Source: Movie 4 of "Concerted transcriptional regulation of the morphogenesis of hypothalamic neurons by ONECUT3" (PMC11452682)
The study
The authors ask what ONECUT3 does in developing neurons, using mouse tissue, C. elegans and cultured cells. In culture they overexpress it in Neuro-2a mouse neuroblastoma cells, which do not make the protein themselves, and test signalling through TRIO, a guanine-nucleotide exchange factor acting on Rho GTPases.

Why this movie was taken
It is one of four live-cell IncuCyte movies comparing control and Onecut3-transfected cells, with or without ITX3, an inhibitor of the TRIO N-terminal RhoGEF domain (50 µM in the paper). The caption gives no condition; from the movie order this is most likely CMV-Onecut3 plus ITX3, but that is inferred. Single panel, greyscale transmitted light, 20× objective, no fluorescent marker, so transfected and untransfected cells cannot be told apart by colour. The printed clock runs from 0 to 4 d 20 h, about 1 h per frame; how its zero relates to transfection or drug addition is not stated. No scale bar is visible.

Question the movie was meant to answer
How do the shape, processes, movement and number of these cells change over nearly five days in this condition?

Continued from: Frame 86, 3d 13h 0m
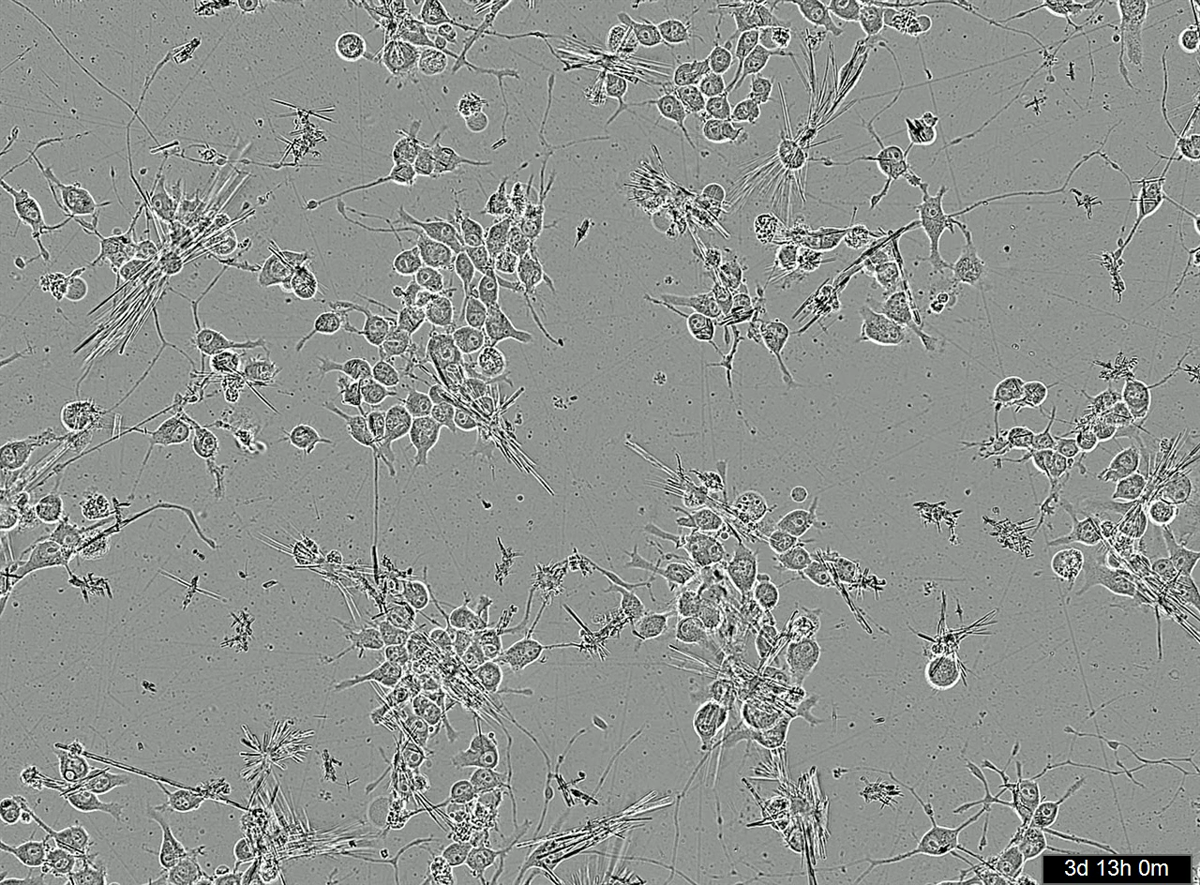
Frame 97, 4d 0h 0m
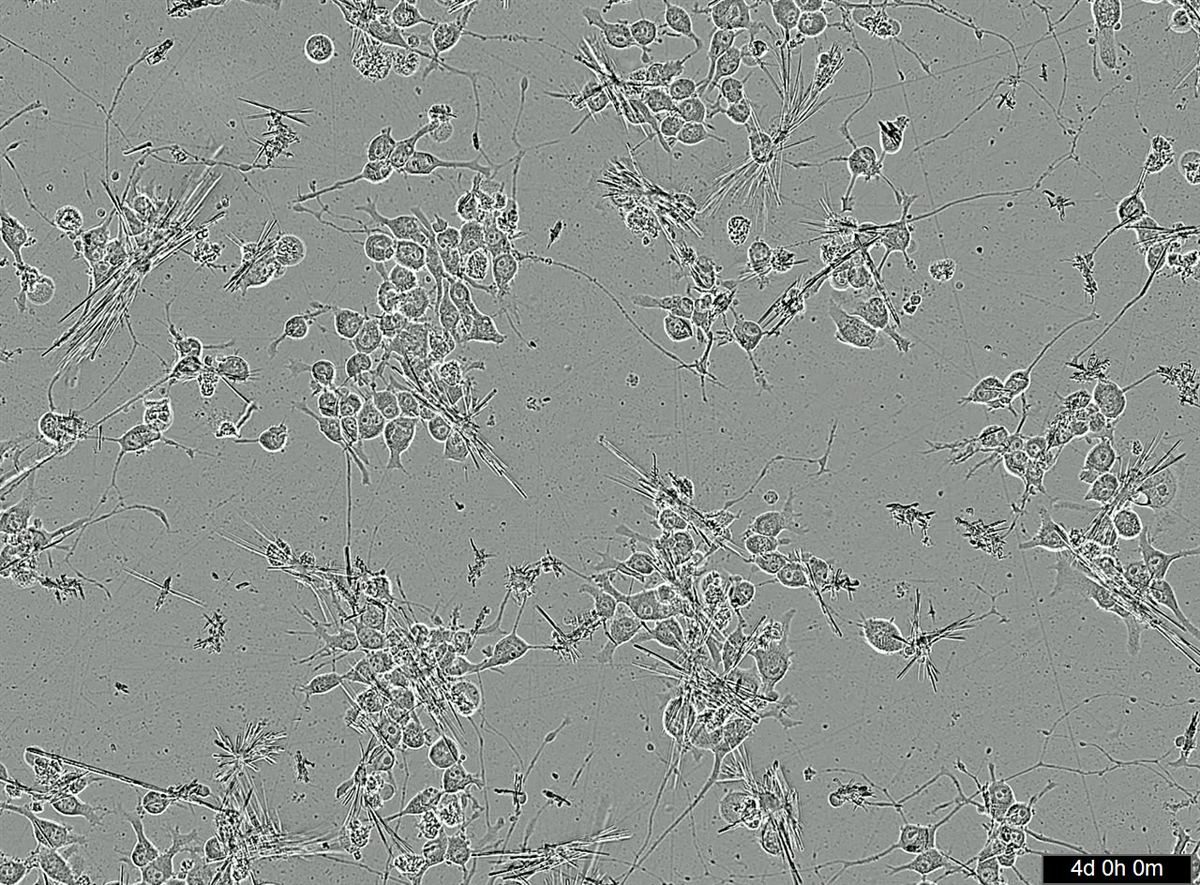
The cells still extend long processes, now often from established clusters toward neighbours. The central group has sent a thin process from its right side by day 3, 15 h; by 17 h it spans many cell bodies to the outgrowths of the upper-right group, and it is still there, beaded, at day 4. Physical contact seems likely; a functional connection cannot be inferred. The crystal-held bridge between the two lower clusters and the central-to-lower link both persist, whereas free processes toward the bridge from the right-hand lower cluster come and go within hours. This supports anchorage at both ends as a stabiliser.

The round cell at the isolated star-shaped crystal leaves it by 15 h, joins back to it by a thin process at 17 to 18 h, and lies against it again by 20 h, still round. Return along that process suggests traction toward an anchored tip, so the crystal may serve as a holdfast for the body after all. By the end a branched process extends beyond the crystal.

Attrition continues: a flattened cell beside the upper-right group rounds at 14 h and becomes a small granular body, probably dying. Outgrowth capacity thus outlasts the health of the culture, although the active ITX3 level remains unknown.

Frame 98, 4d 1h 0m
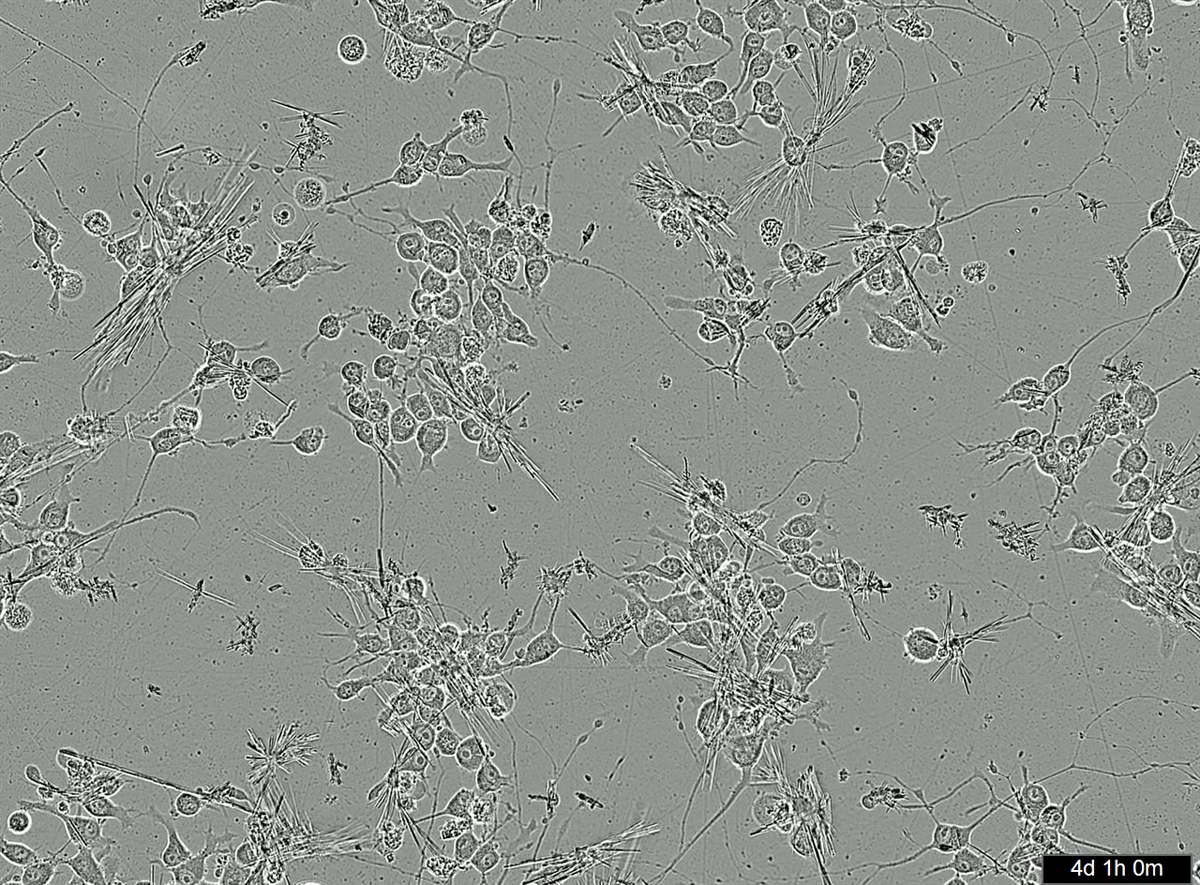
The cells keep protruding quickly while death now reaches the edge of the central group. Allowing for a sideways jump of the whole field, which is not migration, two smooth cells on that group's left flank have given way within an hour to smaller, granular, irregular bodies, with a gap beside them. Such shrinkage looks more like apoptosis than the earlier ballooning, though no marker confirms it.

At the small crystal cluster further left, one cell flattens and sends a broad process away from the group. Its round neighbour is gone, and two round bodies now lie nearby; it may have detached, or they drifted in.

The free process from the right-hand lower cluster lengthens by about a cell body and turns, while the branched left-hand cell's process now reaches the ballooned remnant. The cell at the star-shaped crystal, slightly drawn out an hour ago, is rounder again, yet the branched process beyond its crystal has lengthened, so a rounded body does not mean protrusion has stopped nearby. Outgrowth and loss still run side by side.

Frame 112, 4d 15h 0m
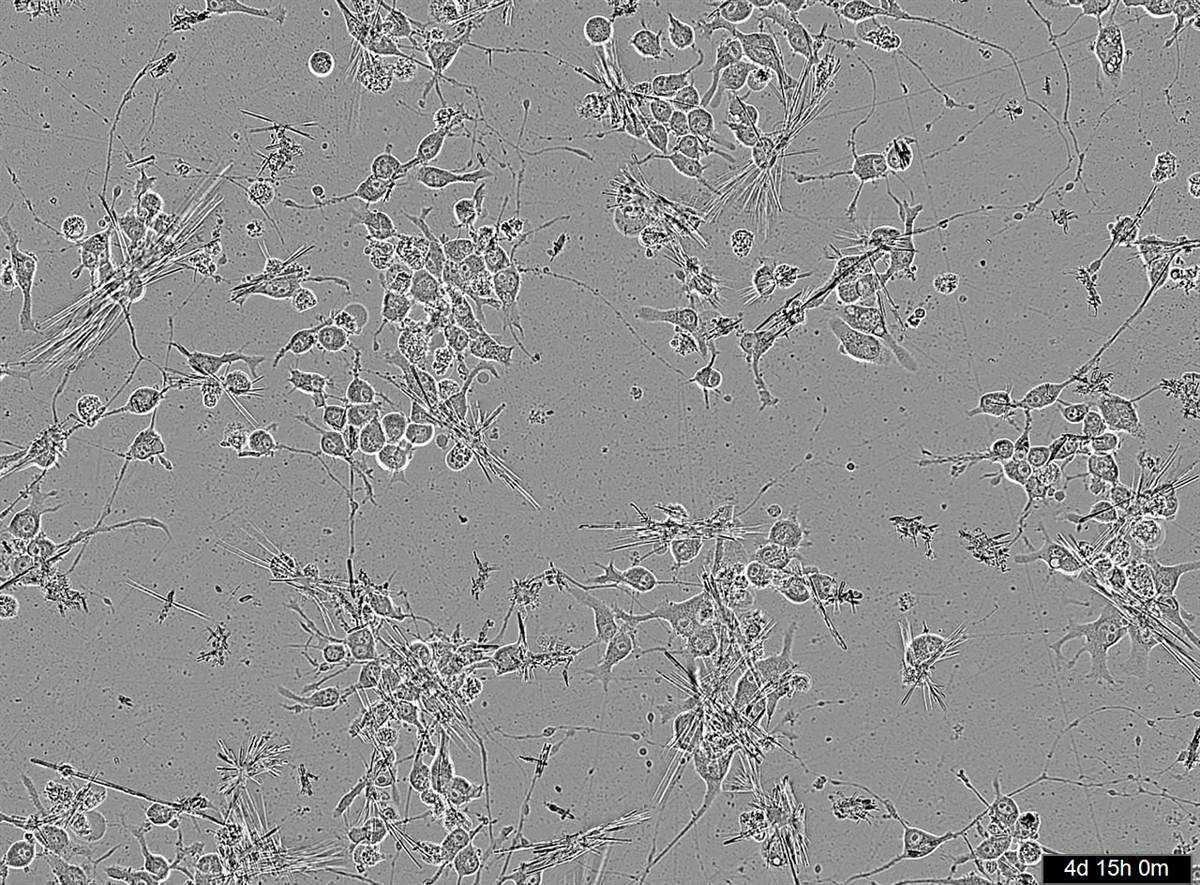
The cells keep turning protrusions over, and some now shift toward or onto the structures their processes had reached. By 9 to 10 h a cell body from the upper-right group sits at the far end of the long process from the central group, where earlier only branch tips met. The round cell beside the star-shaped crystal moves onto it between 14 and 15 h, and the crystal's arms turn with it; the process beyond that crystal had reached a cell at the right-hand edge by 6 to 9 h, then thinned.

A beaded process can still be a working one: that from the right-hand lower cluster is beaded from the start, yet it keeps re-routing its tips and is still extended at 15 h. A branched left-hand cell, by contrast, probes to its right around 6 and 13 h, withdrawing each time.

That right-hand cluster's upper needle bundle swings from oblique to horizontal between 10 and 11 h, perhaps dragged by cells, so crystals are not always the fixed anchors I proposed.

Broad flattened cells at the right-hand edge suggest Rac activity persists, possibly through other GEFs. More central-group cells turn granular, and a granular body on that group's left balloons by 15 h, so attrition continues.

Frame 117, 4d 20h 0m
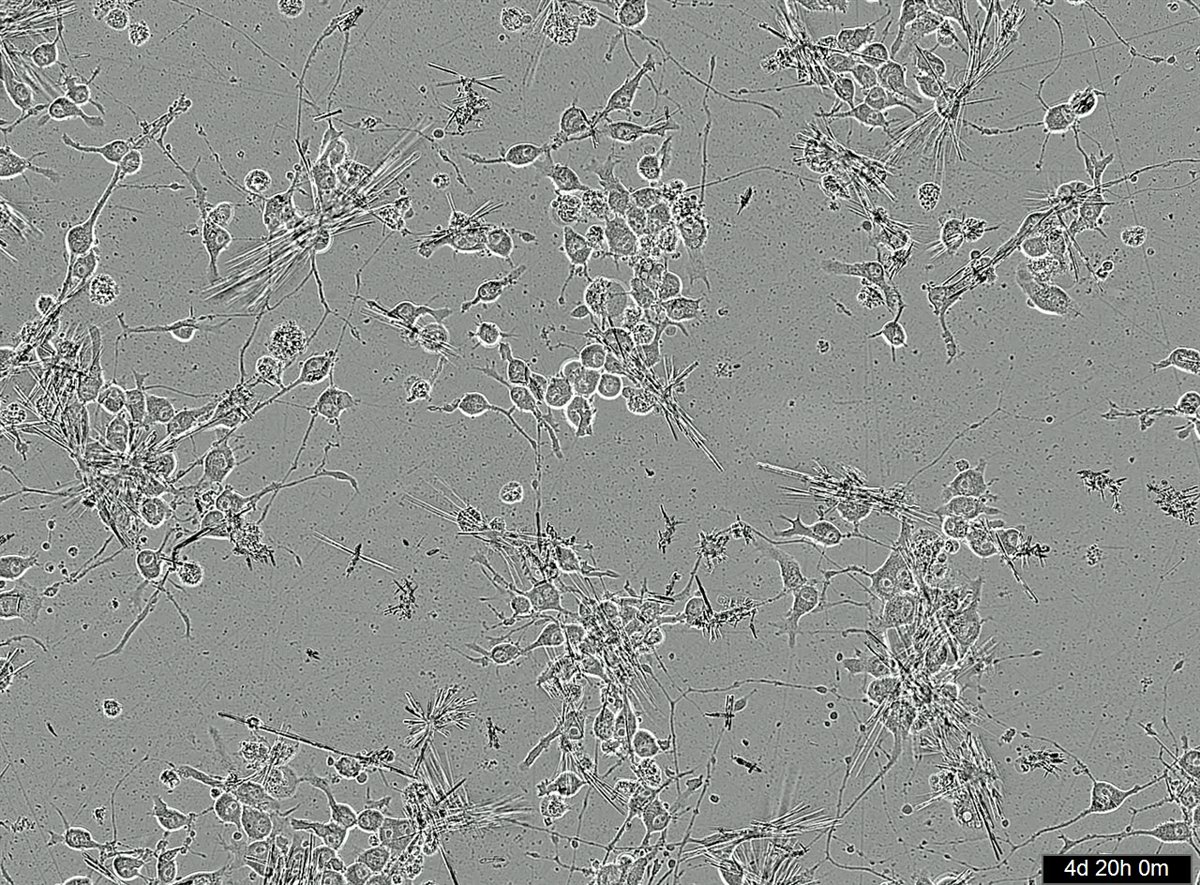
The cells reach the end of the recording still protruding, but their extensions remain provisional and cell loss continues. The long process from the central group disappears between 17 and 18 h while the cell body at its far end stays put; withdrawal or breakage could explain this, and contact at both ends was not the reliable stabiliser I proposed. Another thin process has already arched from the same flank toward the upper-right crystals by 17 h and remains at 20 h, so outgrowth capacity is intact. The central-to-lower link and the beaded process from the right-hand lower cluster also persist.

A granular cell at the base of the central group swells into a large balloon, again suggesting failing volume control and probable necrosis. The ballooned body left of that group and the star-shaped crystal with its cell are absent at 20 h, coinciding with another sideways jump of the field, so dislodgement is as plausible as death. Granular round bodies also abound by now in the crystal-free companion cultures, so crystals and drug are not required for such loss.

Over nearly five days, outgrowth, movement and some division coexist with mounting attrition. If ITX3 was active, TRIO's N-terminal GEF was not absolutely required for outgrowth; the longer, denser processes of the crystal-free Movie 3 culture leave room for a strong contribution.

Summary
Neuro-2a cells balance protrusion, adhesion, contraction and division, and here all four continue beside growing cell loss. At 0 h the cells are sparse, mostly round or short-spiked, with one long process. Needles, probably precipitated ITX3, appear by 1 h and become widespread; they also form in companion Movie 2 but not in Movies 1 and 3. By 1 d 21 h the cells have gathered into chains and clusters, through probable divisions and adhesion, and send long processes across open substrate. Many processes withdraw within hours: one distal segment is lost between 2 d 16 h and 17 h. The central-to-lower link, which reached crystals by 1 d 11 h, persists to the end. Cells also migrate, and one joins the upper-right group by 3 d 6 h. Ballooning is clear by 2 d 14 h; shrunken granular bodies accumulate later. By 4 d the cells bear many long, thin, often beaded processes, and a new one has arched out by 4 d 17 h. If ITX3 was active, N-terminal TRIO signalling was not absolutely required for this outgrowth. Other Rac GEFs could contribute; DOCK4, for example, promotes neurite elongation in Neuro-2a cells (PMC6974517).

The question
The movie answers the descriptive question partly. Cells change from mostly compact, short-spiked forms (0 h) to clustered cells with much longer processes (1 d 21 h, 2 d 22 h, 4 d 0 h). They move and remodel throughout. Cell number clearly rises from 0 h to 1 d 21 h, with probable divisions such as the one at 2 d 16–17 h, but death, crystals, overlap and field jumps leave later net growth uncertain. Beside the companions, outgrowth here looks modest: the crystal-free Movie 3, probably Onecut3 alone, shows dispersed cells with a denser web of longer processes, whereas Movie 2, probably control plus ITX3, looks much like this one. That fits the supplement's statement that ITX3 reduces the ONECUT3 response, without abolishing outgrowth. The movie alone cannot apportion effects to ONECUT3 or TRIO: each condition is inferred and shown in one field, transfected cells are unmarked, free ITX3 is unknown, and crystals may act physically.

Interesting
1. Crystals may act as footholds: processes persist at them while segments beyond are lost (1 d 12–14 h; 2 d 16–17 h), and a detached round cell returns to one after joining it by a process (3 d 15–20 h). Confidence is moderate for association and low for cause, since cells also move crystals (4 d 10–11 h, 4 d 14–15 h). Inert needles or adhesive micropatterns, with paxillin imaging, would test it.

2. Late processes are long and beaded (4 d 0 h, 4 d 20 h). This could mean neuron-like maturation with varicosities, or degeneration; one beaded process kept re-routing its tips from 4 d 1 h to the end, so beading is not simply terminal, while another vanished at 4 d 17–18 h. Confidence in the form is high, in either meaning low. Live tubulin and mitochondrial imaging, then Tau and synaptic staining, would separate them.

3. Cells seem to die in two ways, by ballooning (2 d 14–22 h, 4 d 20 h) and by shrinkage with blebbing or granularity (3 d 6–7 h, 4 d 1 h). These suggest necrosis or late apoptosis, and apoptosis, respectively. Granular bodies also abound late in the crystal-free Movies 1 and 3, so culture age may suffice, although ITX3 induces apoptosis and necrosis in primary leukaemia cells (PMC9405324). Confidence is moderate for two morphologies and low for mechanism. Annexin V, propidium iodide and caspase-3/7 reporters could distinguish them, with vehicle, filtered-drug and crystal-only controls to find the trigger.

